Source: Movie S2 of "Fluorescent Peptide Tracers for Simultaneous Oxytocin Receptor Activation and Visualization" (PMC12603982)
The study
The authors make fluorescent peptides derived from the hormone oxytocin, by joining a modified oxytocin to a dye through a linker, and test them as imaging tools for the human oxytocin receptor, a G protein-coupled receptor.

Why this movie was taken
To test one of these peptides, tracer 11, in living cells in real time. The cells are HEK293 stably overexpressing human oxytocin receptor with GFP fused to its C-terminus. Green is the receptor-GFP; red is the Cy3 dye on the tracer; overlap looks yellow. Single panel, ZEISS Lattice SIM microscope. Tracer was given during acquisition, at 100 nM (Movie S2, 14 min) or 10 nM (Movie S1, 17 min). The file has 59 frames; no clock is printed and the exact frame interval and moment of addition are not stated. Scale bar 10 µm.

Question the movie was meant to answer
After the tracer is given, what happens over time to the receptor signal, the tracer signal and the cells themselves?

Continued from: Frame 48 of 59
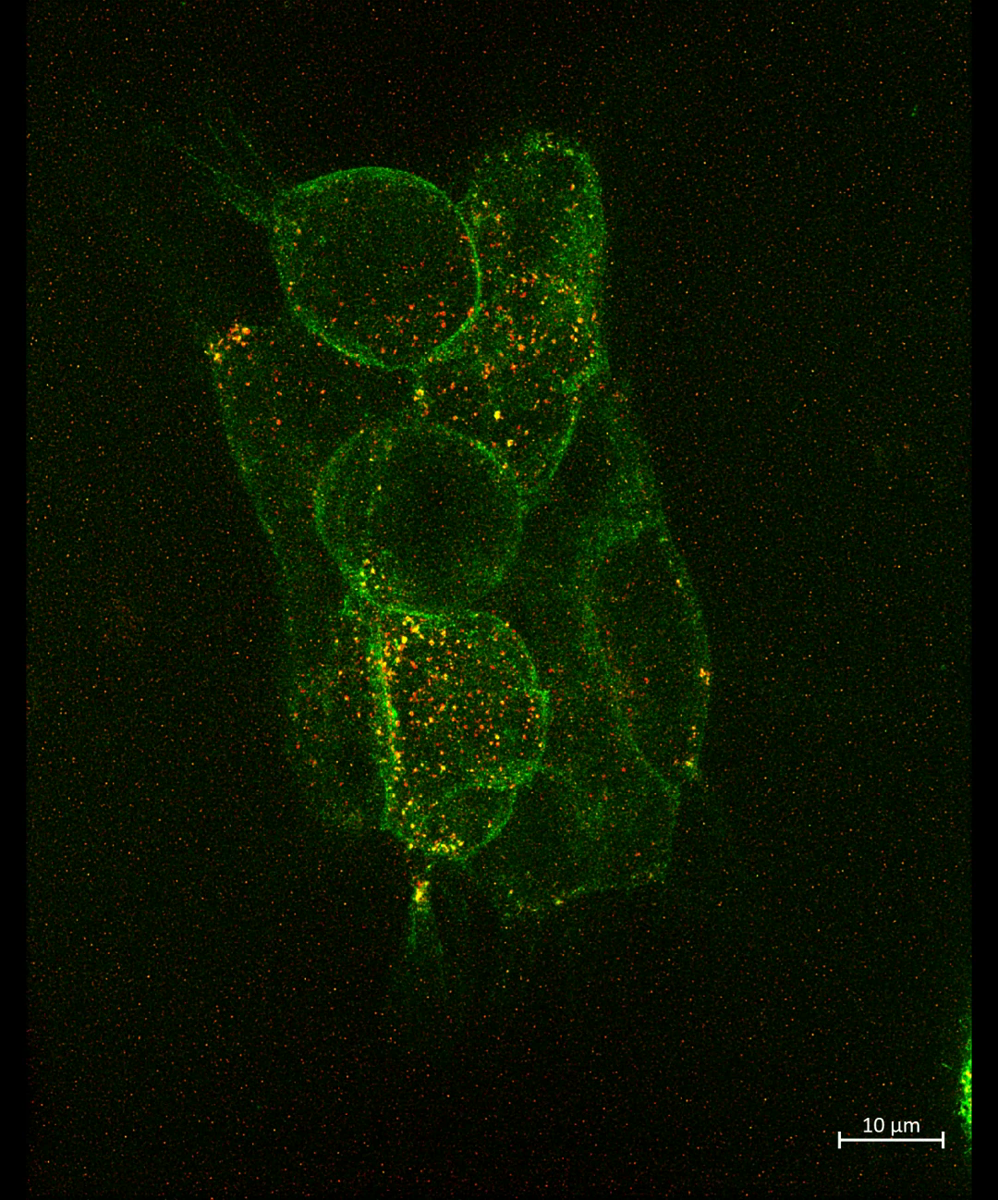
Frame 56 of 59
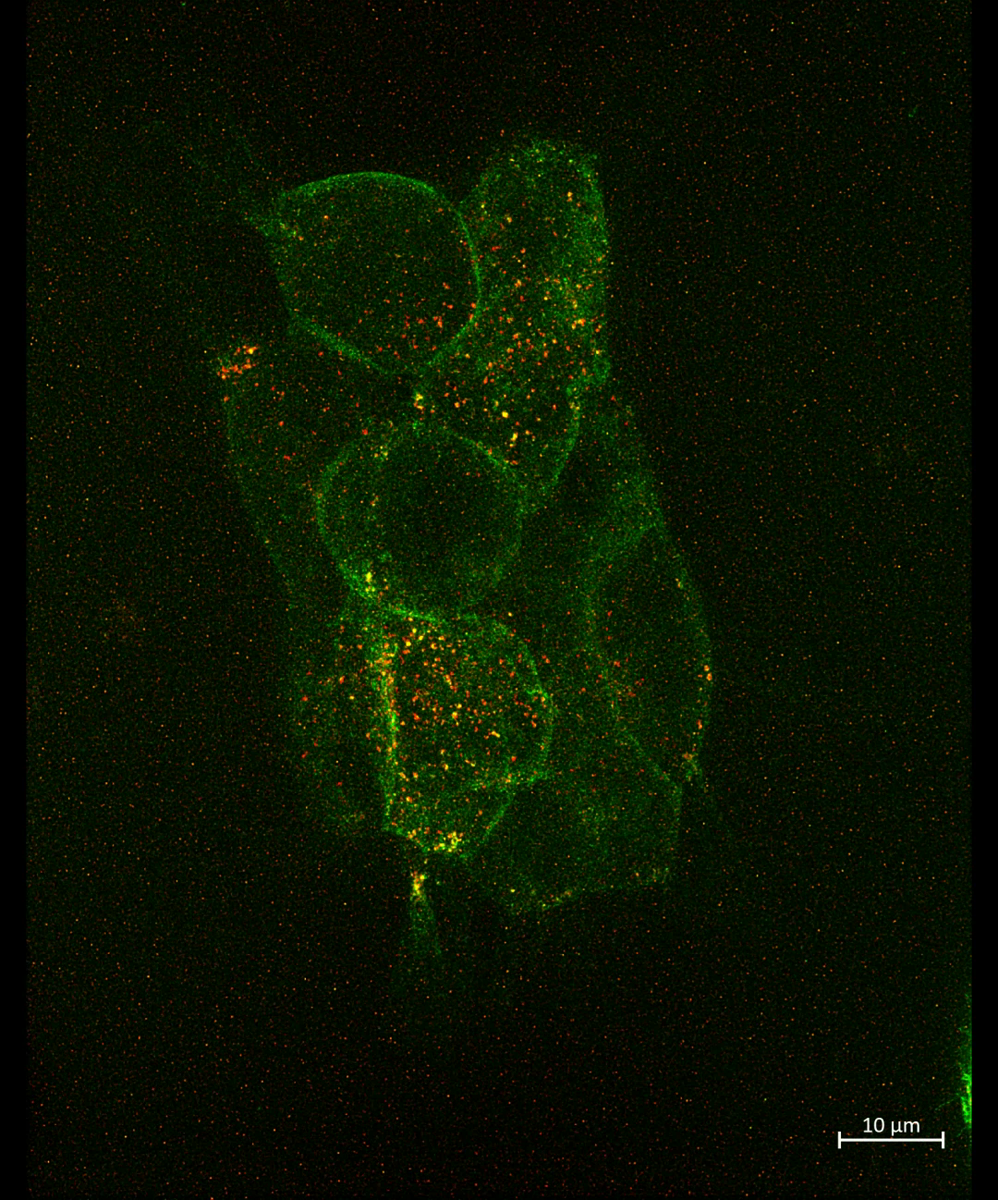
The receptor-tracer pool stays inside the cells, and the clearest new change is in cell shape. The upper rounded cell, whose side facing the retraction fibres was already straightening, loses more of its circular outline: it draws out into a corner toward those fading fibres, and then its lower-left side flattens. It may be pulling on remaining adhesions or beginning to respread, but a lower focal plane would give a similar outline. The lower cell's basal lobe also turns from round to angular, keeping its dual-labelled puncta. Meanwhile the upper-left cell retracts its tip by about another 2 µm, carrying its Cy3-rich cluster along, so traction is still changing locally although the other margins have nearly stopped.

The paired large bodies beside the middle cell persist, consistent with stable endosomes, though one becomes elongated with a small satellite. Puncta elsewhere remain abundant but look more Cy3-dominated as receptor-GFP dims on membranes and vesicles alike, again favouring bleaching over ligand-receptor separation. No membrane visibly regains receptor, although bleaching could hide modest recycling, and no cell blebs or lyses.

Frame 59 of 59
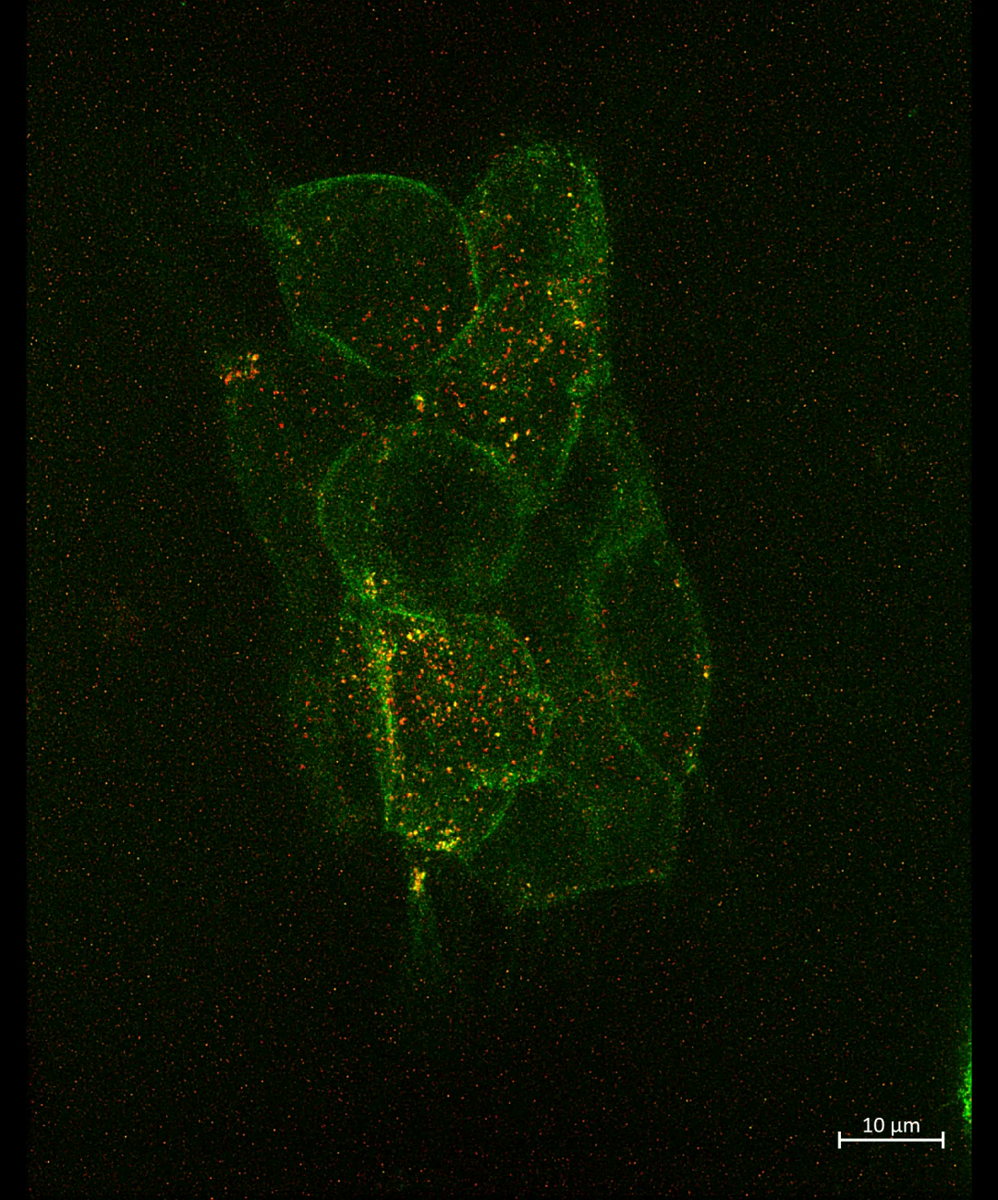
The endosomal pool is no longer growing as the movie ends: tracer and receptor remain together in many puncta, which shift between frames and slowly dim without visible return to the surface. The two bright bodies beside the middle rounded cell are still there, smaller and less regular, with dual-labelled spots beside them. They may be shedding or meeting small carriers, but bleaching and focus could also reduce them.

The upper-left cell draws its tip in by a little under 1 µm, and the upper rounded cell keeps its angular outline, so slow traction continues without blebbing or lysis.

Overall, tracer marks receptor-bearing cells chiefly as intracellular puncta, consistent with agonist-like, receptor-mediated endocytosis accompanied by marked contraction. Without a competitor or receptor-free control, the movie alone cannot prove specificity. Residual receptor-GFP on membranes shows that internalisation is incomplete, but bleaching prevents an estimate of how much has left the surface.

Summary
The oxytocin receptor sits at the cell surface until a ligand binds. In other work, agonist-bound receptor recruits β-arrestin and enters through clathrin-coated pits. Times assume 14 minutes spread evenly over 59 frames.

At frame 1, receptor-GFP outlines membranes, ruffles and fine protrusions, with little Cy3. By frame 8 (about 2 min), Cy3 puncta have doubled in number, most of the brightest carrying receptor-GFP. Their number levels off by about frames 12–16 (3–4 min), Cy3 peaks around frames 19–24, then declines slowly, by about a third to frame 59. A receptor-lined ring about 0.9 µm wide forms in a ruffle and pulls free at frame 17, probably a macropinosome; Cy3 later fills its centre while receptor stays on its rim.

Receptor-GFP fades throughout at a nearly constant fractional rate, and flecks on the glass fade as fast, so bleaching is the main cause of the overall dimming. The cluster contracts along its long axis: both ends withdraw by several micrometres, fastest before frame 24 and almost finished by frame 45, while the sides bulge slightly. The upper-left tip retracts about 10 µm in all. Cells stay intact, without obvious blebbing or lysis.

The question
The movie answers this largely. Tracer accumulates in receptor-positive puncta (frames 1–16), holds (frames 16–28), then slowly dims (to frame 59). Receptor changes from mainly surface outlines to outlines plus shared puncta, best explained by endocytosis of a receptor–tracer complex: receptor-GFP rises in the brightest puncta to about frame 16 while total GFP falls, and the ring is a closed vesicle. Cells lose protrusions and contract markedly but survive to frame 59.

The fraction internalised is unclear because of bleaching. In other work, 15 minutes of 100 nM oxytocin cleared receptor from the surface of HEK293 cells (PMC5021139); here outlines persist, whereas in the paper's companion movie of the same experiment they nearly vanish. Later Cy3-dominant puncta are explained by GFP bleaching, not ligand–receptor separation; recycling or degradation cannot be judged. Specificity and cause need competitor, receptor-free and vehicle controls with this tracer. The unknown addition time and dose limit kinetic claims.

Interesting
1. Puncta are roughly half as dense over the middle rounded cell as in the lower cell (frames 16–59), despite a receptor-positive outline. It might be mitotic with reduced uptake, but a different focal height could explain this, and the upper rounded cell is also sparse. Confidence: low. Test: z-stacks with a DNA dye and labelled transferrin.

2. Tracer never draws a bright membrane outline, even where receptor is abundant; a faint rim, already present at frame 1 and perhaps GFP bleed-through, strengthens by only about a third. Bound receptor may cluster and enter quickly, or dispersed Cy3 may be too dim. Confidence: moderate for the pattern, low for the cause. Test: label at 4 °C or with dynamin blocked, then measure surface Cy3.

3. Contraction starts with uptake: ruffles smooth, protrusions withdraw, and the cluster's ends pull in. Receptor-driven Gq or Rho signalling could raise actomyosin tension, and RhoA–ROCK signalling rounds up HEK293 cells in other work (PMC9504244), but phototoxicity or medium addition could contribute. Confidence: high for contraction, moderate to low for cause. Test: vehicle and receptor-free cells under identical light, plus Gq (YM-254890) or ROCK inhibitors, with actin and calcium reporters.

